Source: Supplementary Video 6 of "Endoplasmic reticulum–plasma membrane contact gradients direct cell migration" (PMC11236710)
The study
The authors film human retinal pigment epithelial (RPE-1) cells migrating on 20-µm-wide fibronectin stripes, and test how ER–PM contact sites are arranged in moving cells and what they do in migration.

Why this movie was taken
It follows one cell at the dead end of its stripe, as a case in which to compare contact distribution with cell movement. No drug is described for this movie. The cell stably expresses MAPPER–mVenus (green, reporter of ER–PM contacts), mTurquoise–CAAX (grey, PM) and iRFP–SEC61β (magenta, ER). Five panels show the same cell, left to right: MAPPER; CAAX with MAPPER; SEC61β with MAPPER; MAPPER/CAAX ratio; MAPPER/SEC61β ratio. The ratio panels are colour-coded, with no colour bar in the frames. Spinning-disk confocal, focused at the bottom of the cell, one frame every 2 min; the printed clock runs 0 to 84 min (caption says 82 min). Scale bar 10 µm.

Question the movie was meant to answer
What does the cell do at the end of the stripe, and how, if at all, does the distribution of ER–PM contacts change in relation to its movement?

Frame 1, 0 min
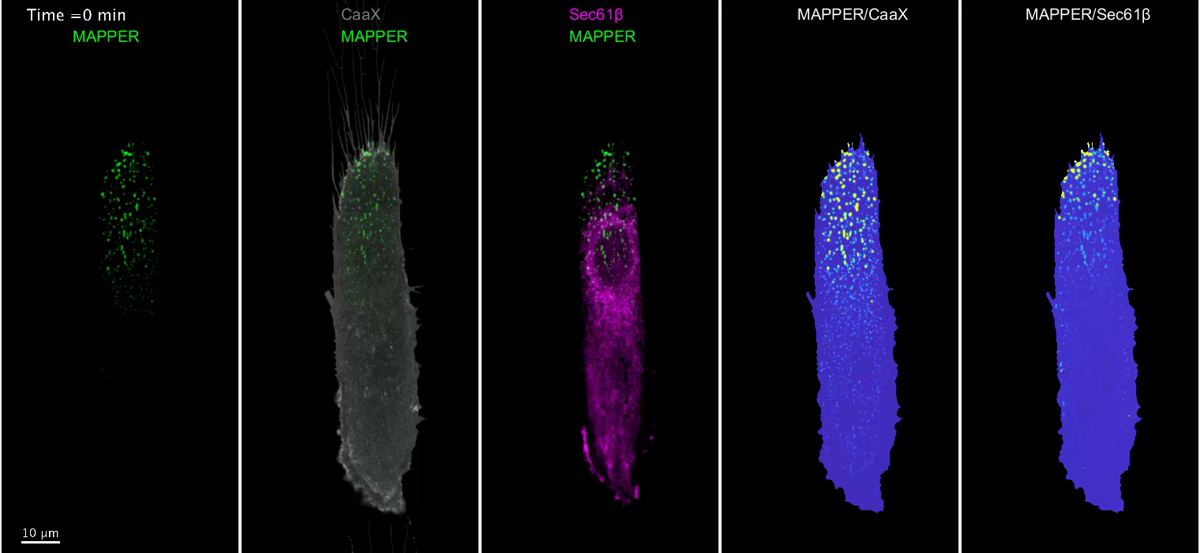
A migrating RPE-1 cell carries its ER throughout the cytoplasm, and at ER–PM contact sites tethers hold the two membranes some 10–30 nm apart without fusion. From other work, these junctions transfer lipids, support store-operated calcium entry and let ER-resident enzymes such as PTP1B act on plasma-membrane substrates, so their placement could bias signalling between front and rear. MAPPER is an ER-anchored reporter with a PM-binding tail, so it concentrates into puncta where the ER meets the membrane. Its ratios to CAAX and SEC61β test whether a pattern merely follows the amount of membrane or ER. The dead end of the stripe tests whether that pattern stays fixed or changes with movement.

The cell starts strongly polarized. Contacts crowd the nucleus-bearing end and thin out steadily toward the other. SEC61β shows ample ER through the contact-poor half, and the asymmetry persists in both ratios, so ER supply alone does not explain it; sparse ER at the extreme tip may inflate the SEC61β ratio there. Long membrane fibres trail from the contact-rich end, probably retraction fibres marking it as the rear, while the opposite end is broad with ruffle-like edges. Fainter fibres there too, however, leave the direction to be confirmed by movement.

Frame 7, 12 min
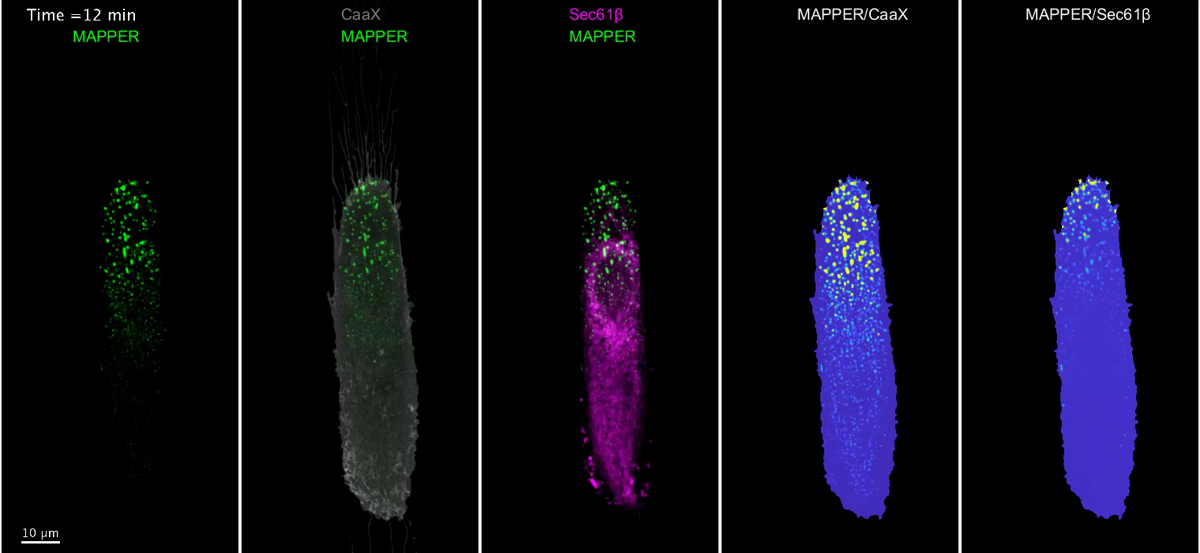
The cell is still pulling its rear in while its front has almost stopped, so it is shortening against what is probably the end of the fibronectin. The contact-rich end retracts about 8–9 µm over 12 min and the nucleus follows by about 7 µm. The opposite edge gains only about 2 µm, mostly early. Retraction fibres left along the vacated track now confirm the polarity inferred earlier. Without new adhesive ground, protrusion probably folds back: CAAX-bright patches speckle the blunted front, consistent with ruffling. Rear retraction probably continues through actomyosin contraction and adhesion release.

Individual contacts do not travel with the rear. MAPPER puncta stay within about 0.5 µm of their place on the stripe while the nucleus slides over them and the rear edge sweeps past. Puncta at the retreating edge are lost, and others strengthen ahead, beneath the nucleus. The gradient is thus kept in the cell's frame by turnover of substrate-fixed contacts; ventral MAPPER foci are also immobile relative to the substrate in migrating Caco-2 cells (PMC10917420). Small puncta reach somewhat further forward in MAPPER/CAAX, though MAPPER brightness fluctuates and MAPPER/SEC61β shows no matching spread. Stalling of the front has not reversed the gradient so far.

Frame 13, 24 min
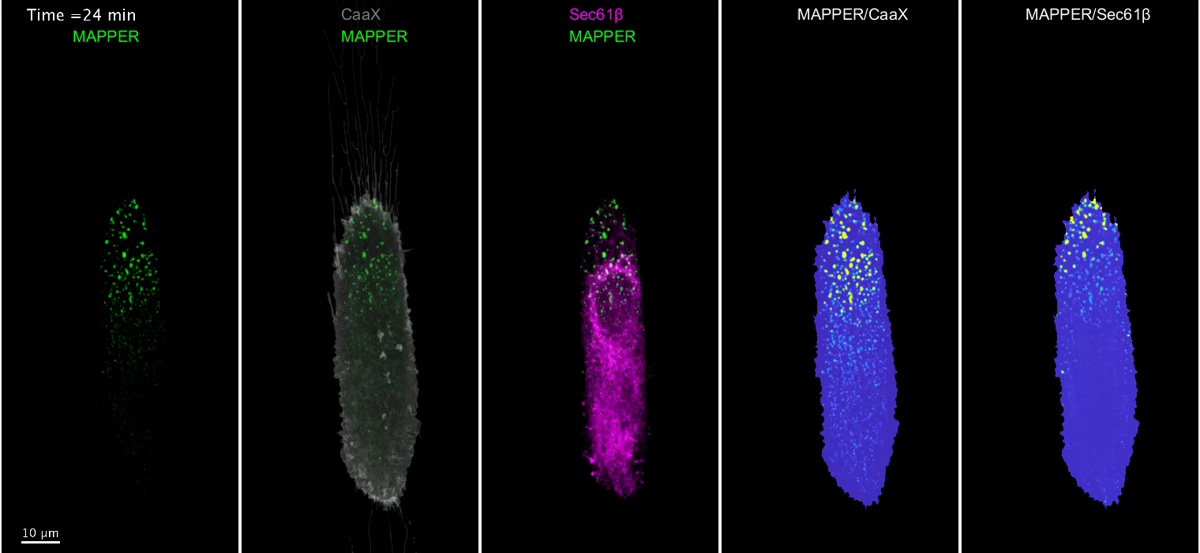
The cell is now losing its front as well: protrusion has given way to slow withdrawal, while rear retraction slows. The rear advances about 5 µm in 12 min, roughly 60% of its earlier rate, and the former leading edge pulls back about 3 µm, mostly late, tapering as it goes. The nucleus still shifts about 5 µm toward the old front. With no new matrix to grip, front adhesions and Rac/Arp2/3-driven protrusion are probably weakening while contractility persists at both ends. CAAX-bright patches become sparser at the front, fitting reduced ruffling; others appear mid-cell from about 18–20 min, possibly membrane folds or internalized membrane.

Large contacts still occupy the old rear and the nuclear region, even though ER remains dense in the front half. They stay fixed on the stripe while the nucleus passes over them, and as the rear edge consumes the last of them, puncta beneath the nucleus strengthen in place. Both ratios keep the original direction of the gradient, with only fine, weak puncta forward; the front half still holds about a tenth of the MAPPER/CAAX puncta signal. Contact polarity has therefore outlasted the loss of forward protrusion, although its peak is beginning to shift from the rear edge toward the nucleus.

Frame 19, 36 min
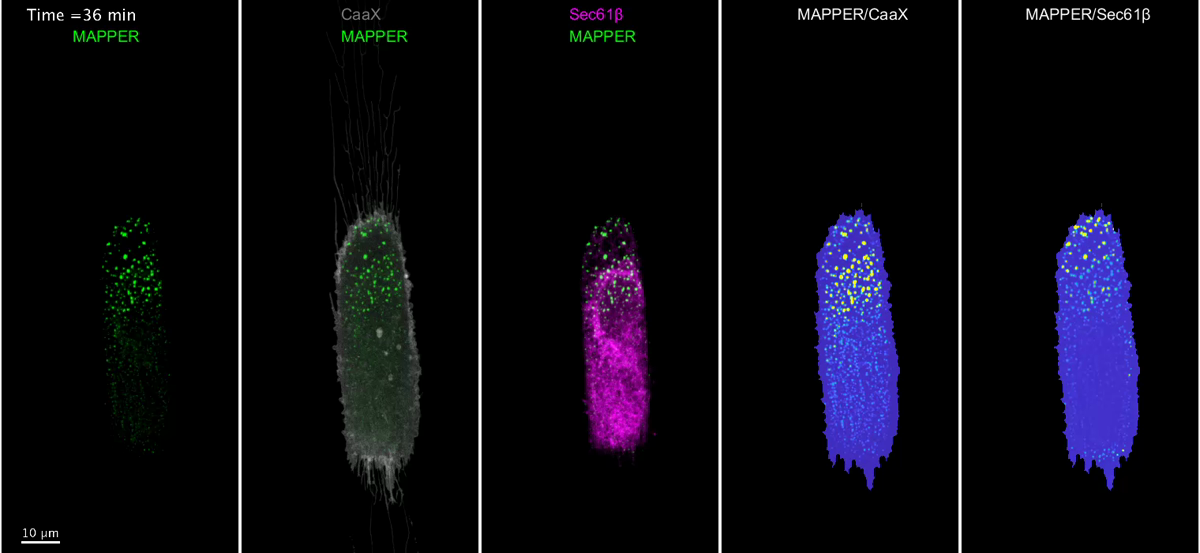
The former front has become a retracting end, so the cell now draws in from both sides. Excluding its trailing spikes, the front margin withdraws roughly 8–9 µm at a fairly steady pace. From about 28 min it leaves tapered membrane spikes and fibres, indicating that adhesions release unevenly while some still hold. The ER edge retreats with it, by about 10 µm. The old rear moves in only about 3–4 µm and becomes blunter, while the nucleus barely shifts, so net forward transport has essentially ended. Actomyosin contraction without renewed protrusion probably drives this shortening.

Large contacts still lie in the old rear half, so contact polarity now opposes the faster retraction, but the polarity is weakening. In MAPPER/CAAX the densest contacts are now around the nucleus instead of at the old rear edge, where signal has thinned, and the old front half has risen to almost a fifth of the puncta signal from a tenth at 24 min. MAPPER/SEC61β still peaks at the old rear, where ER is thin, and specks at the retracting margin may likewise partly reflect sparse ER. MAPPER brightness varies, yet the relative shift is gradual across frames, so redistribution has begun alongside front retraction, before any new protrusion.

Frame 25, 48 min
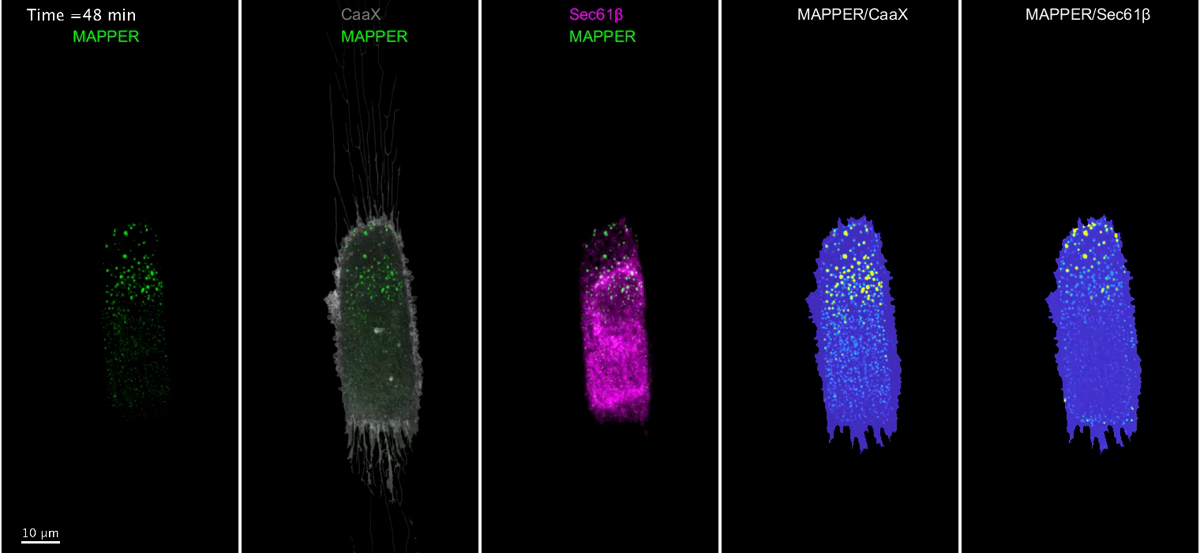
The former front keeps retracting while the old rear is nearly stationary, so the cell's movement is now biased opposite to its original direction. The front margin and ER edge each withdraw about 8 µm, fairly steadily, whereas the old rear moves in only 1–2 µm. Membrane spikes thin into fibres as the front pulls away, now making it resemble a trailing edge, and the ER compacts into a dense band just inside it. No sustained protrusion has appeared at the old rear. Around 42 min, however, a smooth CAAX-labelled lobe bulges from the side beside the contact-rich region, then crumples into a bright mass. Small rounded buds also stud the lateral margins. This resembles blebbing under high contractility, although a ruffle is possible because actin is unlabelled.

The original contact polarity is eroding without yet reversing. Large contacts remain around the nucleus, but puncta at the old rear have become fewer, with MAPPER/CAAX density there about half its starting value. Fine puncta meanwhile strengthen in the old front half, which now holds about a quarter of the signal; MAPPER/SEC61β there rises only slightly, apart from marginal specks. The gradient is thus flattening after more than 20 min of front retraction, before any lasting protrusion.

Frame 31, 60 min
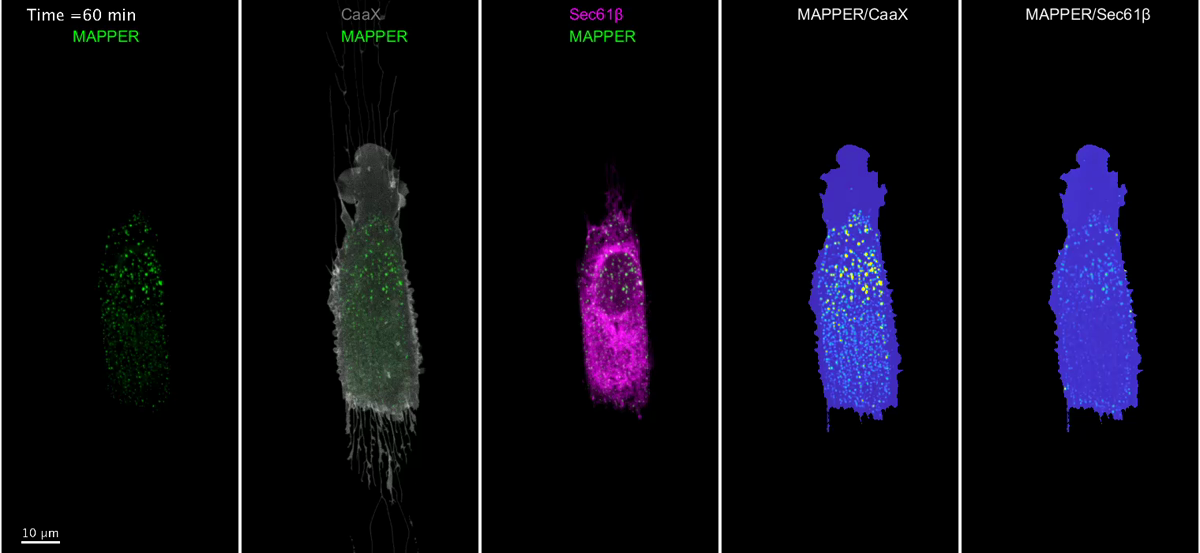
The cell has reversed: its old rear becomes a new leading edge, sending a protrusion back over the track it came from. That margin stays nearly still until about 56 min, then advances roughly 17 µm in 4 min. The smooth, rounded CAAX-labelled lobes that swell at its tip and sides look bleb-like, so cytoplasmic pressure probably contributes, together with or before actin-driven spreading; neither was measured. The nucleus shifts about 5 µm the same way, mostly late, while the old front retracts about 5–6 µm, mostly before the protrusion starts.

The contact gradient has flattened before this happens. By 56 min fine puncta are clearly stronger through the old front half, which holds about a third of the MAPPER/CAAX signal, and MAPPER/SEC61β rises there too around 54 min. Some large contacts still sit at the base of the protrusion, with the densest around the nucleus, so the gradient was weakened but not reversed when protrusion began. The new sheet itself is almost contact-free, although a thin SEC61β strand extends well into it; membrane apparently outruns contact assembly. MAPPER/SEC61β dims at 60 min, but raw MAPPER and MAPPER/CAAX do not, so this is not evidence of contact loss.

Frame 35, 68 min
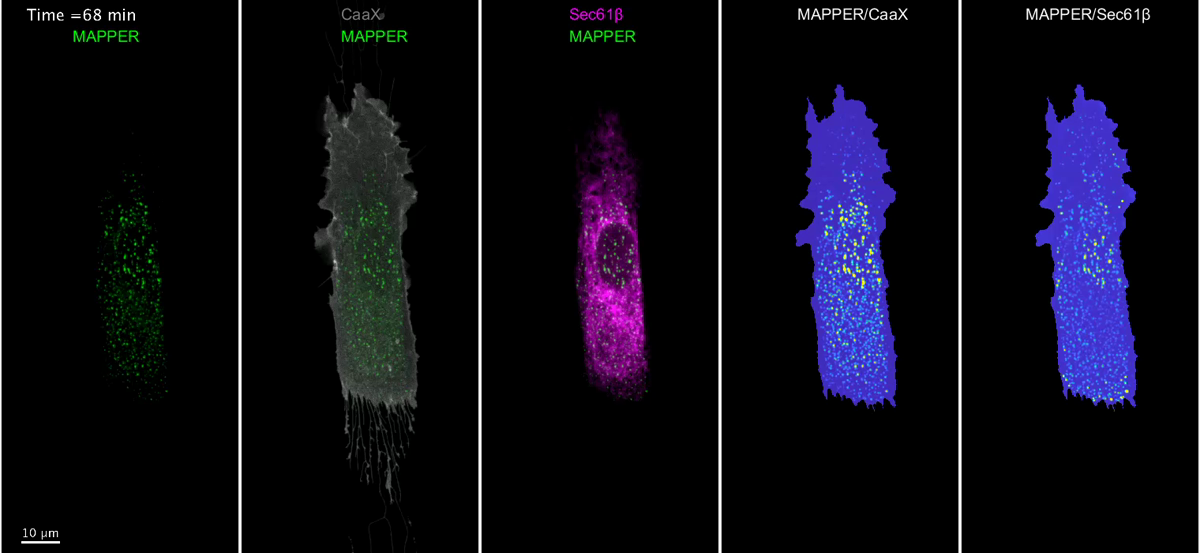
The reversed cell is consolidating its new front, converting the lobed protrusion into a broad lamella that fills the track. The sheet gains about 13–15 µm, nearly half of it in the first 2 min, pauses around 64–66 min, then pushes out a new tip. Large rounded side lobes at 60–62 min shrink or become ragged, ruffled edges by 64–68 min, consistent with early bleb-like swellings giving way to actin and adhesion on fibronectin. The nucleus follows by 7–8 µm, but the new rear retracts only about 3 µm, so the cell elongates and rear release lags.

The ER catches up, its thin strand broadening into a network that nearly fills the sheet, yet contacts in the sheet stay sparse and small. ER arrival is therefore not sufficient for abundant contact formation. Existing large contacts do not ride with the nucleus: they stay within about 0.5 µm of their positions on the stripe while the nucleus slides forward over them. They now lie mid-cell mainly because the front has grown beyond them. Fine puncta strengthen toward the new rear in MAPPER/CAAX, whereas SEC61β-normalized puncta at that margin may partly reflect thin ER. A front-low pattern has thus emerged, largely because new membrane was added without contacts, but its peak is still around the nucleus.

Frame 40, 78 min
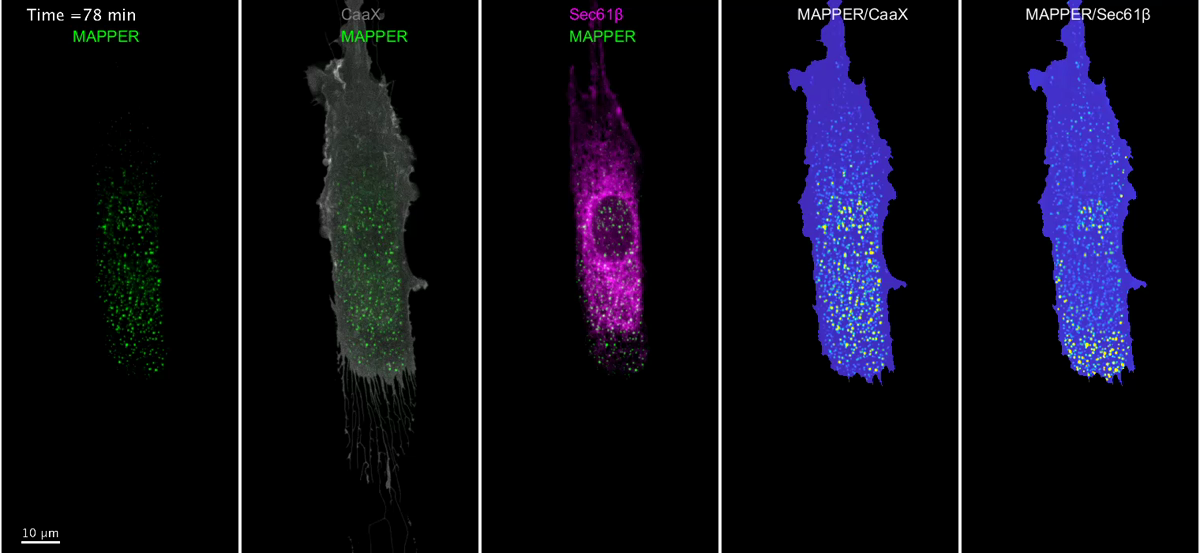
The reversed cell is now migrating as a unit, and its contact gradient has largely caught up. A narrow protrusion gains about 20 µm within 4 min, leaves the field, then widens at its base. Meanwhile the rear retracts about 6–7 µm, spinning out retraction fibres, and the nucleus advances about 7 µm, so rear release is now coupled to forward movement.

Contacts now run from sparse, fine puncta in the front to dense, strong ones from the nucleus to the new rear. The puncta remain fixed on the stripe as the nucleus advances over them, leaving the large ones further back relative to it. Behind the nucleus, puncta brighten at fixed sites from about 70 min in raw MAPPER and MAPPER/CAAX, so the new rear contacts grow or stabilize locally instead of being carried there.

From about 72 min bulk ER withdraws from the rear faster than the membrane, yet puncta persist there, probably held by tethered ER remnants. This inflates MAPPER/SEC61β at the rear but cannot explain the MAPPER/CAAX change. The rear-high pattern thus emerges some 15–20 min after protrusion began. It is the last step of a sequence in which the old gradient flattened first, then contact-free membrane extended, so the full reversed gradient did not initiate the turn, but earlier loss of the old one could have contributed.

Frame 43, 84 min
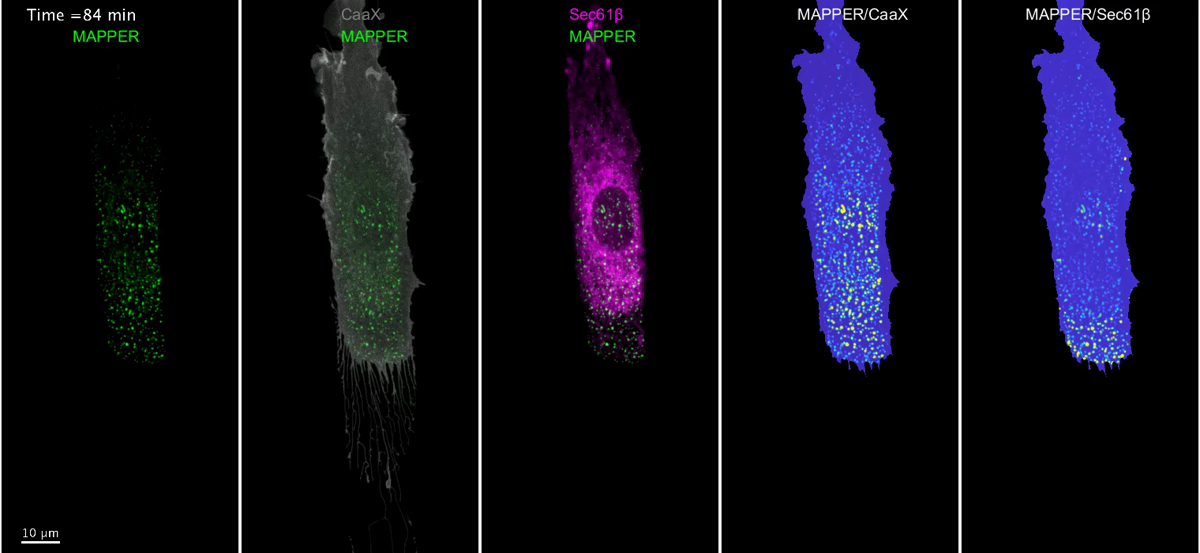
The cell keeps crawling back along its track with its reversed polarity settled. Over 6 min the rear retracts about 3 µm and the nucleus advances 2–3 µm, gradually, as retraction fibres stay anchored behind. The front lies beyond the field, but its visible base broadens with CAAX-bright ruffles and ER filling in behind, consistent with continuing actin-driven spreading.

The contact gradient holds and its rear share strengthens slightly in MAPPER/CAAX. Puncta remain fine and sparse ahead of the nucleus and large from there to the rear, still fixed on the stripe while the cell moves over them. In MAPPER/CAAX this is a broad plateau, whereas the sharp rear band in MAPPER/SEC61β coincides with the ER-depleted zone and is partly inflated by it.

Across the movie the old gradient flattened during front retraction and before renewed protrusion, while the opposite rear-high gradient formed only after it. Loss of contact polarity thus precedes reversal and its re-establishment follows. Weaker contacts near the old front and rear could have helped release the old polarity, and the new rear contacts could stabilize the new one, perhaps by restraining rear signalling, but one unperturbed cell cannot test either.

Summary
This RPE-1 cell reverses direction at the end of its fibronectin stripe, and its ER–PM contact gradient first flattens and then re-forms the other way round. At 0 min MAPPER contacts are dense from the nucleus to the rear and sparse in an ER-filled front. The rear retracts over 0–24 min while the front stalls, probably for lack of adhesive ground. Individual contacts stay fixed on the stripe as the nucleus and rear edge pass over them. The front then withdraws, clearly from about 28 to 48 min, leaving fibres where adhesions probably release unevenly. Meanwhile contacts thin at the old rear, large ones persist around the nucleus, and fine puncta build toward the old front.

Between 56 and 60 min the old rear sends out a fast, partly bleb-like protrusion over its former track. By 68 min ER fills this sheet, yet contacts there remain sparse. The new rear then detaches, and by 78 min the cell migrates as a unit. Contacts strengthen in place at the new rear, and this pattern persists at 84 min. Pressure, actin protrusion and actomyosin contraction probably drive the movement, but none was measured.

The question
The cell retracts, reverses and crawls back, and its contact gradient changes in three steps. First, before any new protrusion, it flattens: the old front half's share of MAPPER/CAAX puncta signal rises from about 2% at 0 min to 10% at 24, 26% at 48 and about 35% at 56 min, while density at the old rear falls by nearly half. In the paper's movie of a steadily migrating cell (Supplementary Video 1), the corresponding share stays near a tenth for 48 min. Second, at 58–68 min the protrusion makes the new front contact-poor because membrane is added without contacts. Third, the new rear becomes contact-rich by about 78 min, 15–20 min after protrusion began.

The movie answers the descriptive question for one cell. Causality stays open: loss of the old gradient precedes reversal and could permit it, while the full opposite gradient follows movement. MAPPER/CAAX supports this best; ER depletion inflates MAPPER/SEC61β at the rear, and that panel dips in single frames such as 60 min.

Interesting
First, ER enters the new protrusion by 68 min without forming abundant contacts. Tether availability, PM lipids or cortical actin may limit assembly there. The mismatch is clear, its cause unknown. Imaging endogenous tethers with PI(4,5)P2 and actin reporters, then inhibiting Arp2/3, would test this.

Second, strong contacts occupy a rear zone poor in bulk ER at both 0 and 84 min. Tethering may retain thin ER when bulk ER withdraws. I am moderately confident, since weak SEC61β signal may hide tubules. Correlative electron microscopy and tether depletion could test it.

Third, contacts are fixed to the substrate while the cell moves over them. Over 0–12 and 68–78 min the puncta shift less than about 0.5 µm while the nucleus moves about 7 µm, and puncta at the new rear brighten at fixed sites. The gradient must therefore be made by local assembly, maturation and loss, not by carrying contacts along. My confidence is high for the fixed positions, moderate for local growth because MAPPER brightness fluctuates. Ventral MAPPER foci in migrating Caco-2 cells are likewise immobile and depend on VAPA for their stability (PMC10917420), so adhesion-linked anchoring is plausible here; imaging MAPPER with a focal-adhesion marker and depleting VAPA would test it.

